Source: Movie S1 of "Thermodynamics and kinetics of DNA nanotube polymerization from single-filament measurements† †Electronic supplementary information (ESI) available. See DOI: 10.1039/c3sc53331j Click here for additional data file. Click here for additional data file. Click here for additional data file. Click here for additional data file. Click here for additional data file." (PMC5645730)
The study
The authors build nanotubes from identical synthetic DNA tiles (no cells or proteins) and film single nanotubes by total internal reflection fluorescence (TIRF) microscopy at different temperatures and free-tile concentrations, to measure the rates and energetics of assembly.

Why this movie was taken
It documents how nanotubes behave in the imaging set-up. Pre-formed nanotubes are in a glass capillary at 36.7 °C, with no free tiles added at the start, in Tris-acetate/magnesium buffer with 0.3% methylcellulose, a crowding agent used to keep nanotubes close to the glass, where the TIRF illumination reaches. The signal is Cy3 fluorescence on the tiles, shown in greyscale. In the study's pre-formed nanotubes, fully Cy3-labelled segments look bright and segments with 33% Cy3 and 67% Cy5 tiles look dim. Single panel; 64 frames, about 15 s apart, with the printed clock running from 0.25 to 16.00 min. Scale bar 10 µm.

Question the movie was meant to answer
How do nanotubes held near the glass by a crowding agent behave over time, individually and in relation to one another?

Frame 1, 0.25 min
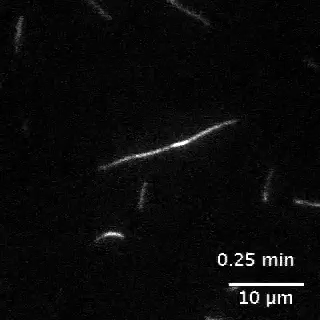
DNA nanotubes are being filmed here, each a hollow polymer of identical tiles made of a few synthetic strands. Tiles join through short complementary sticky ends, and the lattice curls into a tube. No motor or nucleotide fuel is involved, so tube ends should gain or lose tiles according to temperature and free-tile concentration. With no free tiles added at 36.7 °C, net loss from the ends is expected until released tiles balance it. Methylcellulose excludes volume, pressing tubes toward the glass while probably leaving them free to slide and bend. The same depletion force can draw neighbouring filaments side by side, so the movie tests whether tubes stay individual as well as whether they stay in view.

At the start, most nanotubes lie apart in varied orientations. One spans about 20 µm, and several nearby are roughly 3–5 µm. The long tube is only gently wavy, as expected of a stiff polymer, while a short one below it is arched, probably by thermal bending. The long tube's brighter central stretch of about 2 µm could be a fully Cy3-labelled segment or a second tube already lying alongside it. Fainter tubes and tips may carry fewer Cy3 tiles or sit farther from the glass. One frame cannot show motion, shortening or joining.

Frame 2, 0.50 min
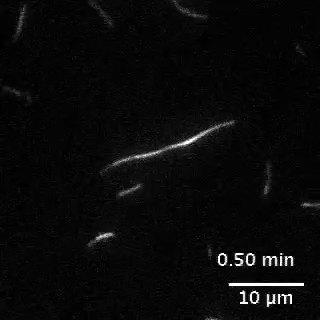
The nanotubes are diffusing while held near the glass, so the crowding agent confines them without pinning them. The roughly 3.5 µm tube below the long one turns by about 50–60° and drifts nearly 2 µm in 15 s, keeping about the same length. Its arched neighbour shifts and nearly straightens, supporting thermal bending over permanent curvature. The long tube barely turns, and only its end nearest these short tubes bends more. For a rod, rotational drag rises roughly with the cube of length, so thermal kicks that spin a short tube hardly turn a 20 µm one.

A faint tube comes into view at the left, probably from deeper solution into the TIRF layer; growth this fast is unlikely without added tiles. The long tube's bright stretch seems to sit almost 1 µm further along, while its ends do not advance that way. This tentatively favours a second tube sliding alongside over a fixed labelled segment. No joining or clear end loss is visible.

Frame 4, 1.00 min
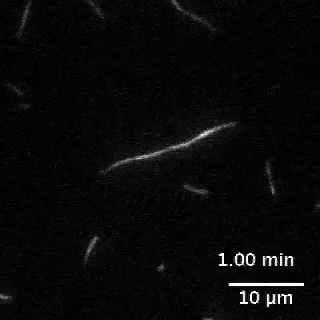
Methylcellulose holds the nanotubes near the glass while they still slide lengthwise. What is probably the same 3.5 µm tube travels about 9 µm in 30 s, largely along its own axis, turning about 40° and becoming slightly bowed at unchanged length. Lengthwise motion drags least on a rod. The lower short tube stays put, then swings about 40°; such unlike movements favour diffusion over bulk flow.

The long tube's ends hardly move, yet its bright stretch stays put and then shifts about 2.5 µm along it. A weaker bright patch stays nearly in place, so the two separate from about 6 to 9 µm. Fixed labels on one tube could not do this, strengthening the case for a second tube sliding alongside, probably held by depletion, although height fluctuations in the TIRF field could contribute.

The faint left tube shows a gap, but a lifted middle or two separate tubes could explain it without breakage.

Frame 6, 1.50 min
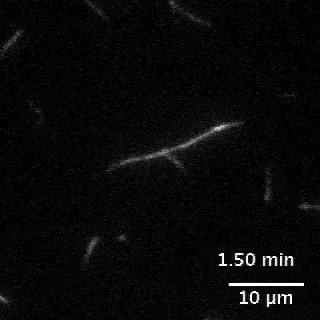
A short nanotube has met the long one, the first clear contact seen between separate tubes. It is probably the same 3.5–4 µm tube, which first drifts away, then moves about 7 µm back within 15 s and lies at roughly 60° to the long tube with one end at its side, like a branch. A true lattice branch is unlikely, because sticky ends along a closed tube wall should already be paired, leaving free ones at the tips. Depletion may hold the contact, since crowding favours overlap, but a passing encounter or a crossing at different heights would look the same in one frame.

The bright stretch moves back about 1.5 µm along the long tube, then forward about 2.5 µm, measured from the tube's own tip, while the long tube itself slides about 1 µm lengthwise at unchanged length. This reversal strengthens the case for a second tube diffusing freely alongside, held sideways yet able to slide. End loss remains undetectable.

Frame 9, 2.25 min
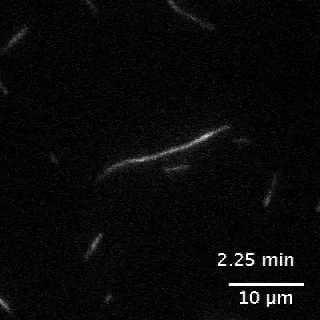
The short nanotube has come away from the long one, so the branch-like contact was a passing encounter or a crossing, not a joint. By 1.75 min it lies about 2 µm clear, and it then turns to nearly parallel without closing the gap. Crowding does not capture every tube that comes close: depletion acts only over nanometres, and an end-on touch offers little overlap to hold it.

The bright stretch behaves differently. By 2.00 min it is close to the long tube's upper end, partly because the long tube slides back beneath it, and by 2.25 min it has returned to about 3.5 µm from that end. A tube lying alongside would be expected to do this: sliding with full overlap costs little, whereas overhanging the tip would lose overlap, which may help keep it on.

The long tube slides about 2 µm overall and bends more at its lower end, still roughly 19–20 µm long. A faint short tube, probably one seen further off earlier, now lies about 2 µm from its upper tip, where free sticky ends could in principle allow end-to-end joining, but the two remain separate.

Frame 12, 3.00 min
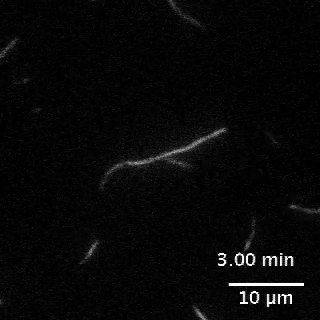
The short nanotube meets the long one again, touching with one end at 2.50 min, swinging nearly parallel about 1 µm away by 2.75 min, then touching near the same place at 3.00 min. A rigid branch would not open and close like this. Confinement near the glass makes such re-encounters likely, so weak depletion attraction may help but isn't required.

The long tube's lower end curls into a hook at an unchanged length of about 19 µm, consistent with thermal bending and no measurable end loss. Its companion has probably slid to the upper tip: by 2.75–3.00 min the last 2 µm there, dim at the start, is nearly as bright as the middle, while the wall 3–5 µm down loses its extra signal. Depletion would favour stopping flush with the tip, because overhanging it would give up overlap. Focus drift could not readily move signal from one place to another like this.

To the right, another short tube travels about 7 µm, mostly lengthwise, keeping its brighter end leading, as a fixed labelled segment would. The faint tube near the long tube's upper tip, or one like it, now lies over 5 µm away; no end-to-end joining is seen.

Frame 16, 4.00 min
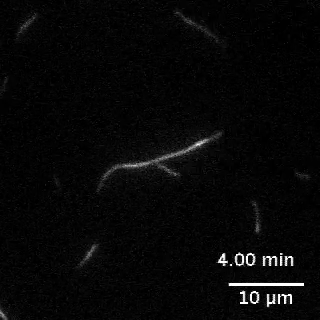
The short nanotube now behaves as if one end is loosely held to the long one, pivoting there rather than just passing by. Its contact stays within about 1 µm along the long tube for a minute, while its free end folds nearly alongside by 3.50 min, swings out to roughly 65° by 3.75, then back to about 50°. Perhaps its tip's sticky ends catch a wall defect, or a short overlap is held by depletion. Chance remains possible, since the lower short tube also barely drifts. Near-parallel alignment does not yet lead to pairing; depletion acts only at nanometre gaps, so the two walls may still lie too far apart, or at slightly different heights.

The older companion behaves differently and keeps its side-by-side hold. By 3.25 min it has slid back from the upper tip, which dims again, and its bright stretch then stays about 4 µm from that end. The lower hook persists, and the long tube's length stays about 19 µm, with no resolvable end loss.

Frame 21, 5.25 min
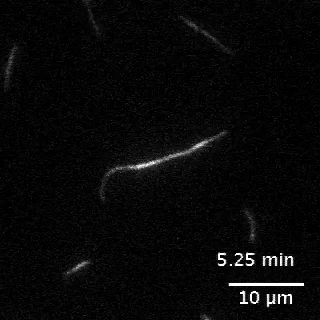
Crowding now brings the short nanotube fully alongside the long one. At 4.25 min it folds to about 30°, by 4.50 it has let go and lies nearly parallel about 1 µm away, and at 4.75 it lies against the long tube with one end still splayed. By 5.00 the end has closed in, leaving a bright stretch of about 3 µm that persists at 5.25. Depletion probably drives this: once the walls touch, overlap along the whole length frees space for methylcellulose. In actin solutions, similar methylcellulose concentrations also bundle filaments (PMC2443286). The new stretch shows that a companion tube can produce such a signal.

Two nanotubes also probably gain length by joining end to end, as matching sticky ends on free tips would allow. A faint fragment just over 1 µm long drifts within about 5 µm of the long tube's lower tip by 4.25 min. At 4.50 it is gone and the tip carries a sharply angled extra piece of similar size. The piece straightens into line by 5.00, and the long tube stays about 1.2 µm longer. The gain lies entirely beyond a fixed brightness step near the lower end, so a shifted focus is a poor explanation. At the left, a tube of about 4 µm meets a fainter one of about 2 µm nearly in line at 5.00 min, and by 5.25 they move as one of nearly 6 µm.

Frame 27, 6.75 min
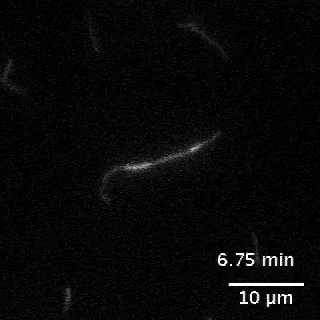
The side-by-side pair holds together: the captured short nanotube stays against the long one for another 1.5 min. Its roughly 3–3.5 µm bright stretch shifts back and forth by only about 1 µm, as depletion with little sliding friction would allow. The older bright stretch now keeps about 4 µm from the upper tip. The distance between the two varies from about 7 to 9 µm, so the partners still seem to move independently.

The long tube stays near 20.5 µm while its lower end curls again. The extra 1.2 µm at that end lasts in every frame, as end-to-end joining predicts; a dim tip that had merely dropped into the TIRF layer should fluctuate. All tubes look dimmer, probably through bleaching or focus drift, so small end losses would be hidden.

At the left, the newly lengthened tube acquires a bend of nearly 90°, which splits it into a longer and a shorter arm and lasts about a minute. The corner probably sits at the fresh junction, where only some of the sticky ends may have paired, leaving a flexible hinge. The roughly 8 µm tube above arches and relaxes freely, while the lower short tube swings upright and drifts 4–5 µm.

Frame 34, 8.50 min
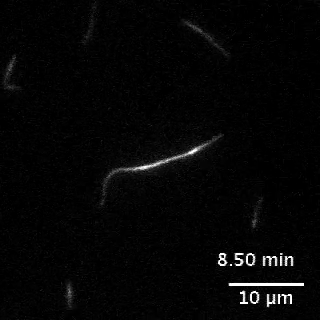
The captured short nanotube stays alongside the long one but still slides. Its bright stretch moves toward the older one, closing their separation from about 8 to 6.5–7 µm, while the older stretch stays roughly 4–5 µm from the upper tip. By contrast, the short tube to the right drifts about 4 µm, mostly lengthwise, with its brighter end fixed at one tip, as a labelled segment should be.

All tubes sharpen and brighten at 8.00 min, so focus drift rather than bleaching explains most of the earlier dimming. The long tube still measures about 20 µm, so net end loss remains below roughly 1 µm.

Its lower hook opens into a fairly straight tail, but a bend of about 70–80° persists just beyond the captured tube. Doubling probably stiffens the paired part, leaving the single tube to bend; a defect or glass contact is also possible.

The angled tube at left stays together while flexing, even rounding into a hook at 8.25, which suggests a compliant corner rather than a rigid one.

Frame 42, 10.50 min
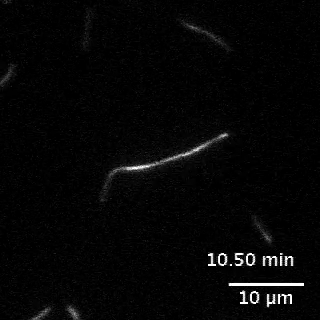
The older companion nanotube probably slides to the long tube's upper tip and stays there. Its bright stretch holds about 4–5 µm from the tip until 9.25 min, then by 9.50 its peak fades as the previously dim tip brightens, and the tip is still bright at 10.50. Bleaching or focus drift would not readily redistribute signal this way, so this supports my earlier reading of 3.00 min. A companion stopping flush with the tip fits depletion penalising overhang.

The captured short tube slides back and forth, ending about 1 µm nearer the bend, which now lies right at its end. This fits pairing stiffening one side, though a defect there remains possible. The long tube stays near 20 µm, with no resolvable end loss.

The angled tube at left opens into a nearly straight rod of about 6 µm by 9.75, with contour length conserved. Its corner was therefore a reversible flexure, perhaps at a weak joint or a temporary glass contact, not a fixed angle.

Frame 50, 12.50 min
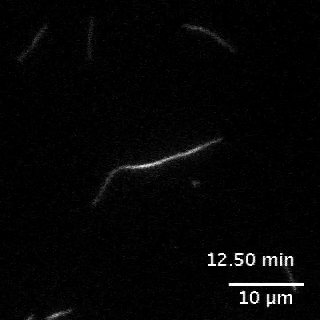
The older companion nanotube probably lets go of the long tube. Its bright stretch of about 1 µm holds at the upper tip until 11.75 min. At 12.00 the tip has dimmed to its bare level, and no extra signal appears anywhere further down, as it would if the companion had slid back. In the same frame a free fragment about 1–1.5 µm long appears near the long tube, roughly 9 µm from the tip, and then moves about 3–5 µm every 15 s. The matching size and timing suggest that the fragment is the companion, although a separate fragment arriving by chance is possible. Depletion pays for overlap length, so the shortest partner should be the easiest for thermal kicks to free.

The captured 3 µm tube stays paired, shifting about 1 µm toward the upper end. At 12.00 the long tube slides about 2 µm toward its lower end and returns 15 s later, yet its bend barely moves in space while the tail beyond it lengthens from about 6 to 8 µm and shortens again. A bend that the tube can slide through argues against a fixed lattice defect; pairing-induced stiffness or a local obstacle fits better.

Total length remains about 20 µm, and a tube of about 6 µm, probably the formerly angled one, re-enters at left apparently unshortened, so end loss is still unresolved.

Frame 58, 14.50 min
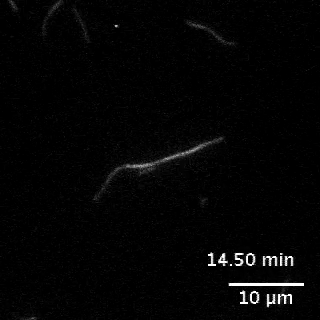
The captured short nanotube keeps sliding along the long one and now appears to peel partly away from it. Its bright stretch shifts about 2 µm back and forth, lying against the bend at 13.25 and 14.25 min. By 14.50 the long tube's wall there is dimmer, and a faint strand of about 2 µm splays beneath it, with its free end probably facing the bend. The loose fragment is still visible elsewhere, so this strand is more likely the captured tube than that fragment. Depletion pairing therefore seems reversible, with thermal kicks opening one end, although full release isn't seen.

The bend barely moves, even when its partner slides away. This weakens my pairing-induced stiffness explanation and makes a local obstacle or glass contact more likely.

The roughly 7 µm tube above flexes from an arch into an S, as thermal bending can produce. Two tubes at left bring their tips close without clearly joining. The long tube remains about 20 µm, so end loss is still unresolved.

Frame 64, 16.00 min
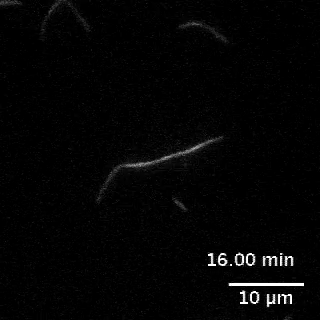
The captured nanotube has probably come off the long one, completing the peeling seen at 14.50 min. A free tube of about 2.2–2.6 µm lies about 1 µm clear at 14.75, touches the long tube end-on at 15.50 and is 5–6 µm away by 16.00. Meanwhile the wall beside the bend has lost its extra signal and returned to its level before the capture, so no partner remains there. Side-by-side depletion pairing thus lasted nearly 10 min but was reversible, while the end-on contact lasted no more than one frame. The tube that paired was about 3.5 µm long; end loss while paired could explain the difference, though part of it may sit out of the TIRF layer, or this may be another tube.

At left, two tubes of about 6 and 5 µm, separate at 15.25, form one smooth arch of about 11 µm from 15.50 onward. The arch keeps its shape for three frames, so their sticky ends have probably joined, but its apex lies at the edge of view.

The bend stays in place, though its partner has gone, which favours a local contact over pairing-induced stiffness. The long tube measures about 20 µm, roughly half a micrometre less than at 5–7 min, and the tube above has shortened from about 8 to 7.5 µm. This suggests slow end loss of about 0.05 µm per minute, as expected with few free tiles, but it is close to what the images can resolve.

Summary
DNA nanotubes are passive polymers here: tile sticky ends hold each lattice together, thermal kicks move it, and methylcellulose keeps it near the glass while probably drawing tubes together by depletion. Short tubes slide and rotate within 15 s, whereas the roughly 20 µm tube mainly flexes and shifts lengthwise. From 0.25 min a bright stretch wanders along the long tube, best explained by a second tube sliding alongside; it rests at the upper tip from 9.50 and probably lets go by 12.00, when a matching free fragment appears. A short tube touches the long one end-on at 1.50 min, separates, returns at 2.50–4.25, lies fully alongside by 5.00, slides there, then peels away at 14.50–14.75. Tubes also probably join end to end: a fragment adds about 1.2 µm to the long tube at 4.50, two tubes at left merge by 5.25, and two more form one arch at 15.50. A bend in the long tube stays nearly fixed in space. The long tube loses only about 0.5 µm after 5 min.

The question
Nanotubes held by the crowding agent stay mobile: they slide mostly lengthwise, rotate if short, and flex, while some leave and re-enter view. Toward one another, most stay separate. End-on contacts with a tube's side are brief or swing (1.50–4.25, 15.50 min). Side-by-side pairing lasts about 10 min or more, allows sliding and is reversible, with one capture and two probable releases. End-to-end joins, once made, are not seen to reopen. The movie answers the question clearly for individual motion and well for interactions, though from few events. Depletion as the cause is inferred, since no field without methylcellulose is shown; in actin, methylcellulose above about 0.2% also bundles filaments, and simple depletion may not be the only cause there (PMC2443286). Slow shortening of about 0.05 µm per minute is suggested but lies near the resolution limit; released tiles could slow it, but their concentration isn't measured.

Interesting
1. Both side-by-side partners eventually leave: the 1 µm one by 12.00 min and the captured one by 14.75, after sliding freely. If depletion pays per unit of overlap, release should become rarer with length. Moderately sure. Label companion and host in different dyes, film faster, and measure paired lifetimes against overlap length and methylcellulose concentration.

2. The long tube's bend stays in place as the tube slides about 2 µm through it and back (12.00–12.25 min), and after its partner leaves. The tube may run past a glass contact or obstacle, rather than carry a lattice defect. Moderately sure. Put fixed marks along the tube and compare differently passivated glass.

3. Fresh end-to-end junctions appear bent: the long tube's added piece sits at a sharp angle at 4.50–4.75 min before straightening, and the joined tube at left keeps a corner until about 9.25 min, then straightens. Partial pairing of sticky ends might act as a hinge that later zips closed. Low to moderate confidence. Join tubes of two colours and follow the junction angle over time, with weaker and stronger sticky ends.

